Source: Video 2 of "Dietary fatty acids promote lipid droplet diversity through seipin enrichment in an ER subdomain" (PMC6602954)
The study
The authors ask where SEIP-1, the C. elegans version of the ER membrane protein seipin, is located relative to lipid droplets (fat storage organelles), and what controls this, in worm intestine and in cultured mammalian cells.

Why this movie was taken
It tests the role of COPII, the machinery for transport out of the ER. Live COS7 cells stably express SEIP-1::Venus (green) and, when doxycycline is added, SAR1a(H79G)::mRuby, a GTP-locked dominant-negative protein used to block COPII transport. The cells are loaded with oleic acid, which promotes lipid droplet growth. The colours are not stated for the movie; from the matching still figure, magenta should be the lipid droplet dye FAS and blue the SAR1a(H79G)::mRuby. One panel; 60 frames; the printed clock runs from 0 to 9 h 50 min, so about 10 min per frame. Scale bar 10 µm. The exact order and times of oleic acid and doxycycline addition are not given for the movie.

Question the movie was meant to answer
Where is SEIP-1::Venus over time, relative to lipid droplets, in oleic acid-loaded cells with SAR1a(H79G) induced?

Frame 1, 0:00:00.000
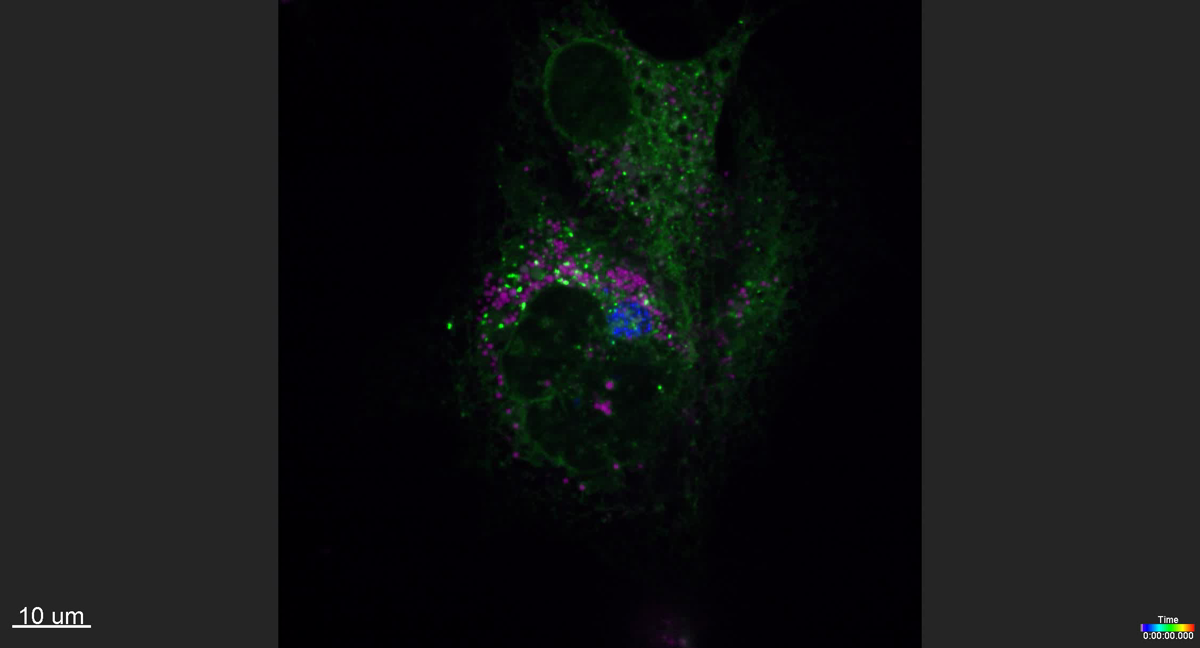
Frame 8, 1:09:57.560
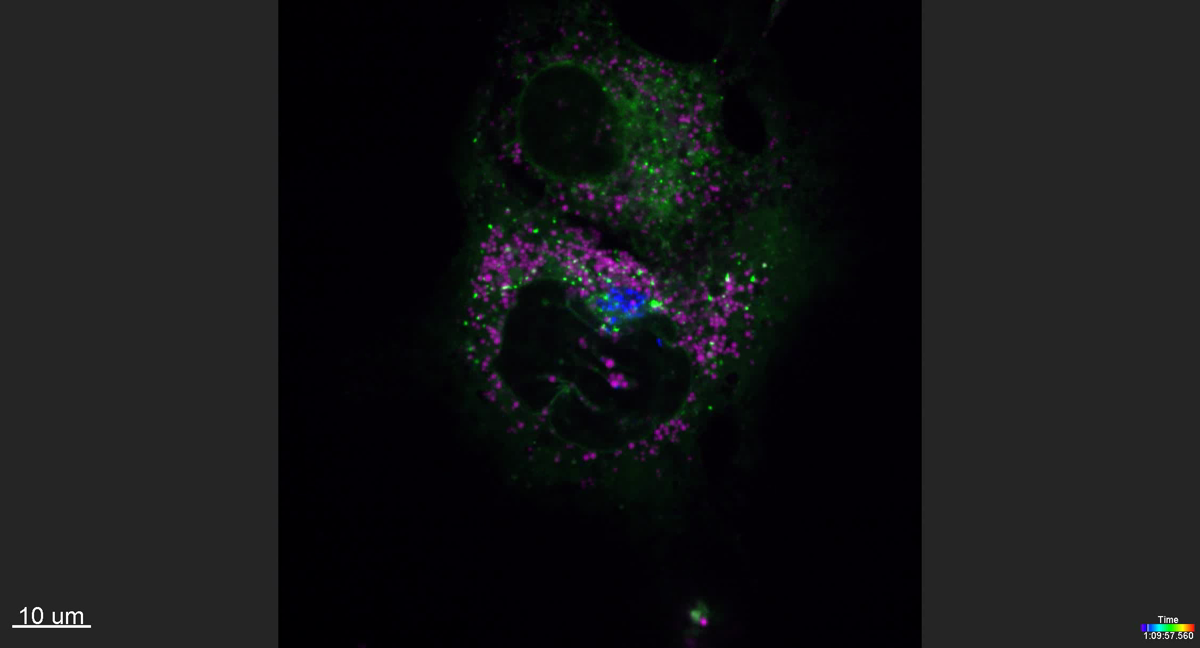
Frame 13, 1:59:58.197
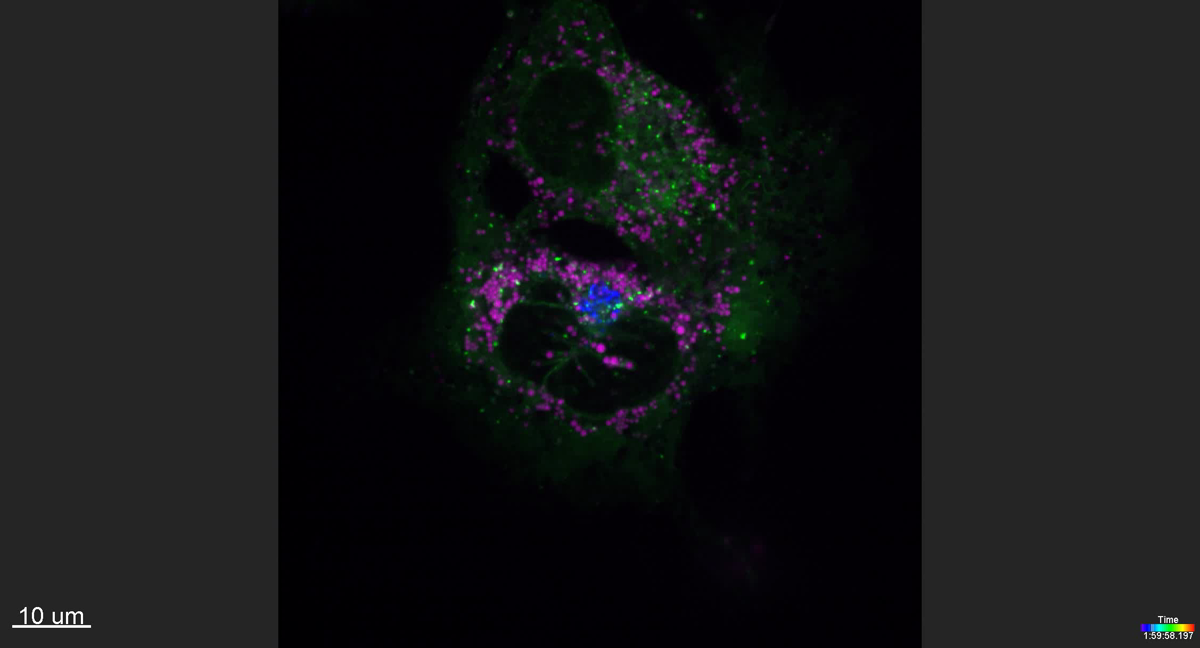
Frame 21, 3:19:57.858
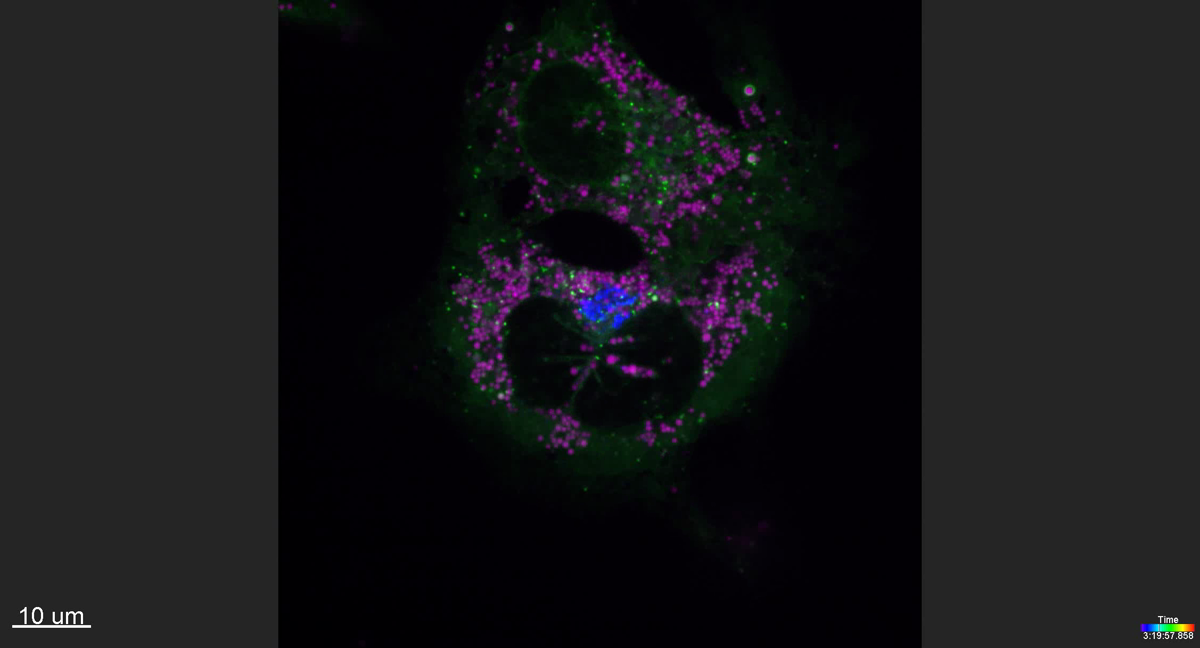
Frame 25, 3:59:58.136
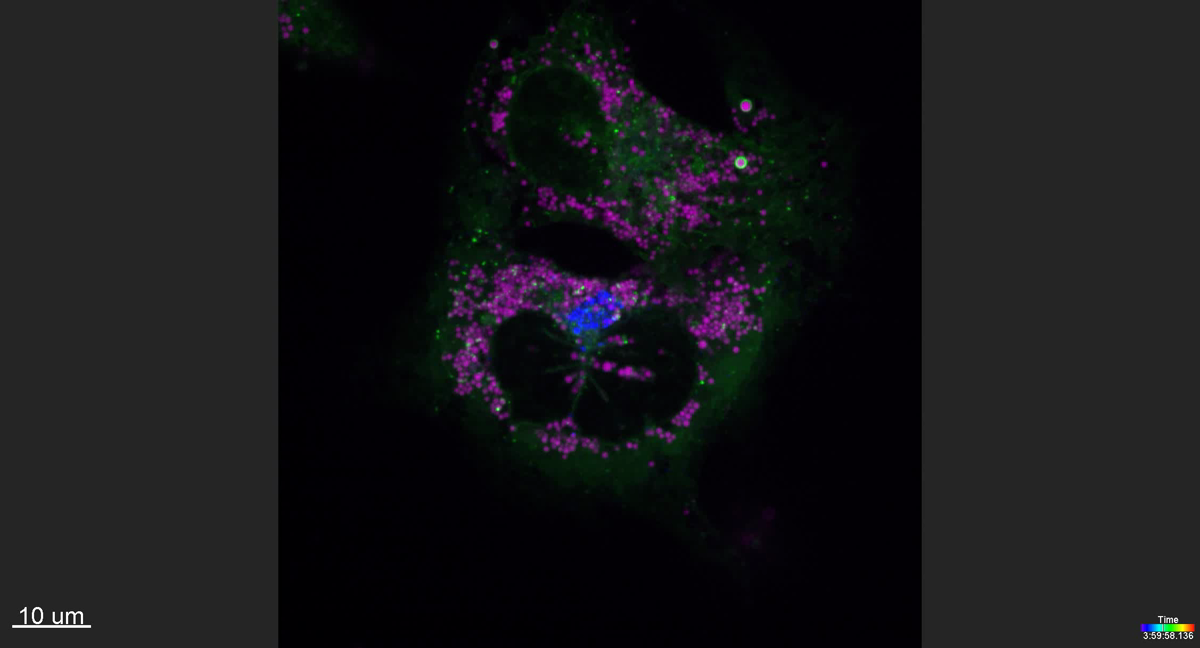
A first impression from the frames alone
SEIP-1 foci with weak FAS open into hollow rings as the lipid core appears. Seen: bright compact SEIP-1 bodies with weak FAS appear by about 1 h 40-50 min. They become hollow rings around brightening FAS cores between about 2 h 40 min and 3 h 20 min. Known: seipin foci normally mark ER-droplet contact sites rather than whole-droplet shells. Inference: a SEIP-1-rich ER domain may be set up before most of the lipid arrives, so enclosure may help make a large droplet rather than decorate one that already exists. Small unresolved rings and focus movement are the main alternatives.

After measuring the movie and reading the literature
Seipin dots open into rings as fat fills
In three of four bodies followed in one movie, a compact dot of the worm fat-droplet protein seipin, already holding a little fat, became a ring around a growing fat droplet; in the fourth the fat was bright first, and the early dots may look solid mainly because they are too small for the microscope to show a hole.

What cannot be settled first: there is one plane every 10 minutes, no ER marker and no z-stack, so whether SEIP-1 encloses a site ahead of its lipid is untested.

Seipin is an ER protein that helps lipid droplets grow. In this movie a few bodies grow large inside a SEIP-1 ring. The first reader proposed that SEIP-1 bodies with little lipid come first and open around a growing core.

The sequence is seen in 3 of 4 bodies followed (A, B, D), 2 of 3 in the stated window. B goes from ring dip 0 and FAS 12-14 (frames 12-13) to dip about 1 and FAS 138 at frame 18 (images). D does similarly at frames 40-56. In A, FAS and SEIP-1 appear together. C goes against the claim: a bright FAS droplet with patchy, weak SEIP-1 at frame 18 gains about ten-fold SEIP-1 later, although its identity across frames 18-21 is less secure.

Does the early solid focus mean a domain built before lipid? Probably much of this is size. A simulated thin shell shows no hole until its radius is about 0.3-0.4 µm, and fitted shells cross that size as dips appear, though A's and B's dips do not match the simulation exactly. FAS is at least 9 background s.d. above its surroundings at the first measured frame of A, B and D, so lipid is never absent.

Whether volume alone explains the brightening depends on the radius used. From frame 15 to 28 B's FAS rises 12.1-fold and its ring-peak radius cubed 11.9-fold, but with the fitted shell radius volume rises only 6.6-fold against 11.7-fold for FAS. Early A, B and D also have low FAS density for their size. A 0.1 µm gap between shell and lipid would produce much of that, and is plausible because the paper's EM puts SEIP-1 on ER tubules around droplets. Defocus dims both channels almost equally.

The paper already holds the main biology: SEIP-1 with LiveDrop at puncta that develop into droplets, puncta that fail to form cages under SAR1a(DN), and stills of this movie in Supplementary Fig. 7d. The eLife 2016 study showed seipin foci meeting nascent droplets that then grow. The shape change is visible in Videos 1 and 3, but without a lipid dye, and some bodies in Video 1 stay filled.

Conclusion: focus-to-ring is confirmed in 3 of 4 bodies. A shell set up ahead of its lipid is possible for B and D, not shown; about 22%.

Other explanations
1. An underfilled SEIP-1 domain made before most lipid arrives (first reader's idea). For: B and D have bright GFP with FAS below typical droplets; FAS/GFP rises later (B 0.23 at f13 to 2.96 at f28); low fitted density in early A, B, D. Against: lipid is already present in 3 of 3; in A FAS and GFP appear together; a thin gap explains much of the low density; C goes the other way. About 25%, for some droplets.

2. SEIP-1 added to a droplet already bright. For: C (1 of 4), FAS 103 with weak GFP at frame 18, then a 10-fold GFP gain. Against: A, B, D. About 65% for C alone, limited by track identity.

3. Focus change. For: one plane, 10-minute steps, moving cell edge; A's dip fluctuates at frames 14-17. Against: simulated defocus dims core and shell almost equally (0.45 against 0.54-0.56 at 0.5 µm), so it cannot give B's 13-fold change in FAS/GFP; D is bright and compact at first. About 5% as main cause; it may contribute in B frames 12-14.

4. SAR1a::mRuby in the core: red and blue are about equal there, so FAS. Under 5%.

5. A lysosome or debris taking up dye: no marker excludes it; smooth growth and the paper's own boxing of C as a SEIP-1 ring argue against. About 5%.

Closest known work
Nearest: PMC6602954 (source, opened): same construct and cells; SEIP-1/LiveDrop puncta grow into caged larger droplets. Left as new: only a FAS time course for four bodies.

PMC5035145 (eLife 2016, opened at passages): seipin foci exist in the ER before oleic acid, meet LiveDrop-positive nascent droplets within minutes, and growth follows; nascent droplets can hold too little lipid for neutral dyes. Same order. Differs: endogenous fly seipin foci, not whole rings, minutes not an hour.

Abstracts only: PMC7857593, seipin traps triacylglycerol in the ER bilayer; PMC8930772, 'cage' there is a nanometre oligomer, not this micrometre shell; PMC7380455, yeast seipin-defined ER subdomains where droplets form.

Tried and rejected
Checks returned no output and are not used; the measurement was rewritten in a check. C's shell fit fails at frames 20 and 26 (negative amplitude); direct profiles are used instead. The printed sigma 0.18 fits were cut off after A frame 19, so densities are quoted at sigma 0.14 only. FAS fits at B12-13 and D40-43 are poor (R2 0.55-0.80), so those densities are approximate. D's ring was judged by eye and its dip was not measured. Whole-field GFP falls over the movie, so absolute GFP over hours was not compared; C's GFP rises against that trend. No body was followed back to a FAS-free stage. A first version of the argument leaned on the 12.1 against 11.9-fold match; the shell-fit radius does not reproduce it, so the weight on volume alone was lowered.

